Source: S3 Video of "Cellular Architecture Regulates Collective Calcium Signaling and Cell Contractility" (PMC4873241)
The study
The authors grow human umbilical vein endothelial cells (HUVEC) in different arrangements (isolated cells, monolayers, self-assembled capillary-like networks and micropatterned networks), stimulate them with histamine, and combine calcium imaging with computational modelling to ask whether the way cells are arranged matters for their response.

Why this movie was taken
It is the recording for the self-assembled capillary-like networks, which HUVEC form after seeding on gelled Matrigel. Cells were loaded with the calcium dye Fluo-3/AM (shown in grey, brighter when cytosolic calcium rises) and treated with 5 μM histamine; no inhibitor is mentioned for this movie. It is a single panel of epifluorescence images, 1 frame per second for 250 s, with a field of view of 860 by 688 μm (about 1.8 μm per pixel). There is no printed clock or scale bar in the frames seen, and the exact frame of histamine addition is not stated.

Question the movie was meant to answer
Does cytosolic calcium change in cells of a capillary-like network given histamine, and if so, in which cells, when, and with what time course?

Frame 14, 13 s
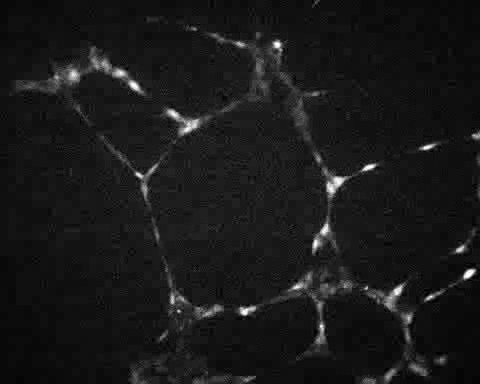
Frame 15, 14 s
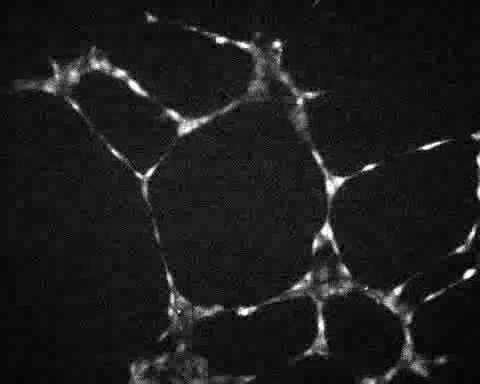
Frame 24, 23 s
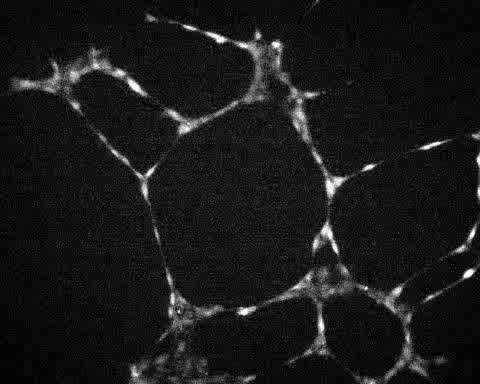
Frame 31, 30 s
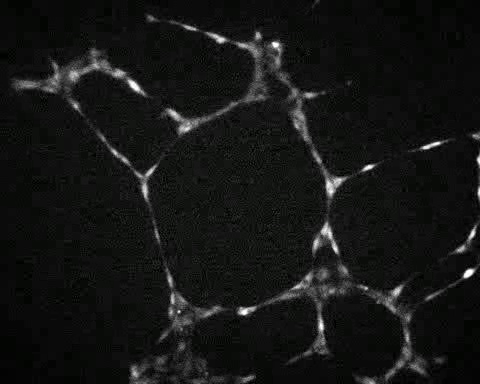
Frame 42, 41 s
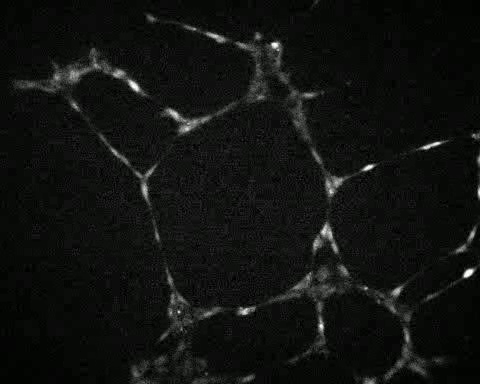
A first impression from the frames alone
Response delay may predict mode: early cells hold a plateau, late cells pulse. Seen in frames and notes: a right-hand spindle cell is among the first to rise and dims least afterwards. The cord below the upper branch point is among the last to join, fades early, then brightens again around 61-65, 90-116 and 243-250 s. Established: in many non-excitable cells strong agonist drive gives a short delay and a plateau, while weak drive gives a longer delay and oscillations. Inference: cells across the network may have different effective sensitivity to the same histamine, so late pulsing would reflect weaker drive rather than network communication. This would unite three features the notes treat separately: delay, decay speed and repeat firing. Two regions are only suggestive, and clipping in spindle cells may hide pulses.

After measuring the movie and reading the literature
Cells that respond sooner fade more slowly
In one network of blood-vessel cells given histamine, places that responded a second or two sooner usually kept their calcium signal longer, while how soon they responded said little about how many times they fired again.

Three tests this idea needs cannot be run: a histamine dose series on this network, gap-junction block with the same cells followed, and a second network calcium movie. What follows is correlation in one network, checked in two other arrangements.

All regions of the network raise calcium within a few seconds of histamine, then differ: some fade slowly, others fade fast and fire again. The first reader proposed that one property, how strongly each cell is driven, sets delay, decay and pulsing together.

The two examples are real. A right-hand spindle cell rises first (half-rise frame 12.6) and takes 108 s to fall by half, without pulsing. The cord below the upper branch point rises near frame 15.3, fades in 16 s and brightens again near 65, 90-115 and 245. The spindle's 'plateau' is a slow decline, and clipping is too slight later on to hide large pulses.

Delay and decay are linked. Of the earliest third of regions 26/31 fade slower than the median, against 5/31 of the latest third; in unclipped regions 21/25 against 7/24. It survives holding position and amplitude constant and a local background correction. It is weaker in less-clipped hand-placed regions (-0.32, p=0.07), so clipping contributes. It repeats in the monolayer (42/65 against 17/65) but is not detected in isolated cells (9/19 against 10/19), where many cells never half-decay and the test is weaker.

Delay and pulsing are at most weakly linked. Pulse number is flat with delay (rho 0.09; unclipped -0.01), with a detector that recovered 22/22 added test pulses. But late regions more often pulse at all: 27/31 against 18/31 (p=0.02), not significant in unclipped regions (20/24 against 16/25), and 6/65 against 0/65 in the monolayer. Slow decay itself goes with fewer pulses (rho -0.30).

So the unified account is only partly supported. The claim that pulsing reflects weak drive 'rather than' communication conflicts with the paper, where gap-junction block cuts oscillating network cells from about 55% to 6%. Lower histamine does give more oscillation in isolated cells, so drive may act too. In HeLa cells sensitivity was not the primary reason for different histamine patterns; in artery endothelium differing sensitivity and latency are known.

Inference (about 50%): regions vary in signalling or calcium handling, tying early onset to slow decay, while pulsing depends mainly on other factors. Mechanism is untested. I found no printed delay-decay relation in a limited search; it is a modest new case of known variation.

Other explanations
1) Weaker drive explains delay, decay and pulsing together (first reader). About 20%. For: delay-decay link; any-pulse 18/31 early vs 27/31 late; S2 0/65 vs 6/65; in isolated cells lower histamine gives more oscillation (Fig 3H). Against: pulse number flat with delay; any-pulse not significant unclipped; early regions (430,298) and (477,136) pulse three times, late (120,158) never. Its 'rather than network communication' clause conflicts with the gap-junction block, though drive and coupling could both act.

2) Clipping or dye saturation makes bright cells look early and slow. About 15% as main cause; likely a contributor. For: hand-placed rho falls to -0.32 and -0.29. Against: 21/25 vs 7/24 unclipped; amplitude partialled out. Dye saturation without pixel clipping not excluded.

3) Uneven histamine arrival. About 10%. For: onset earlier on the right (rho with x -0.38). Against: plane explains 7% of onset variance; link survives position.

4) Pulses or calcium spreading between neighbours. About 5%. Trace correlation 0.16 at 14-22 px vs 0.08 beyond 120 px, but such regions may share a cell or stray light; paper reports no apparent synchrony.

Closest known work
Nearest: PMC4836367 (opened in passages), intact artery endothelium and acetylcholine: cells differ in sensitivity, latency and duration, and the first wave may be sequential activation of cells of differing sensitivity. Left as new: latency tied to decay within a HUVEC network.

PMC4873241 (source, opened): same movie; decay times, oscillation rates, dose and gap-junction block, but no delay relation seen.

PMC3903530 (opened in passages): HeLa and histamine; cell-specific patterns, damping does not depend on dose, so sensitivity is not the primary cause. Against the first reader's inference; different cell, no network.

PMC5199124 (opened in passages): ATP; measures time to half maximum and half-decay per cell; no correlation between them seen in passages read.

PMC4580325 (opened in passages): HeLa; density changes oscillation via stores, not gap junctions; H1 receptor overexpression turns oscillation into sustained calcium at high histamine, which fits a drive effect.

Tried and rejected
Drift and duplicate frames: none. Clipping hiding large late pulses: rejected. Missed pulses: injected ones recovered in main 22/22 silent regions, S1 56/56, S2 189/195. Planar delivery front: R2 0.07. Fixed-threshold onset: same delay-decay result in main (unclipped -0.52), not in S1 (-0.21, p=0.18). Rise time as predictor of decay: none in main (-0.05), weak in S2 (0.23). My first draft said delay does not predict pulsing; narrowed to pulse number after a check. A check failed on a syntax error and was rerun as a check.

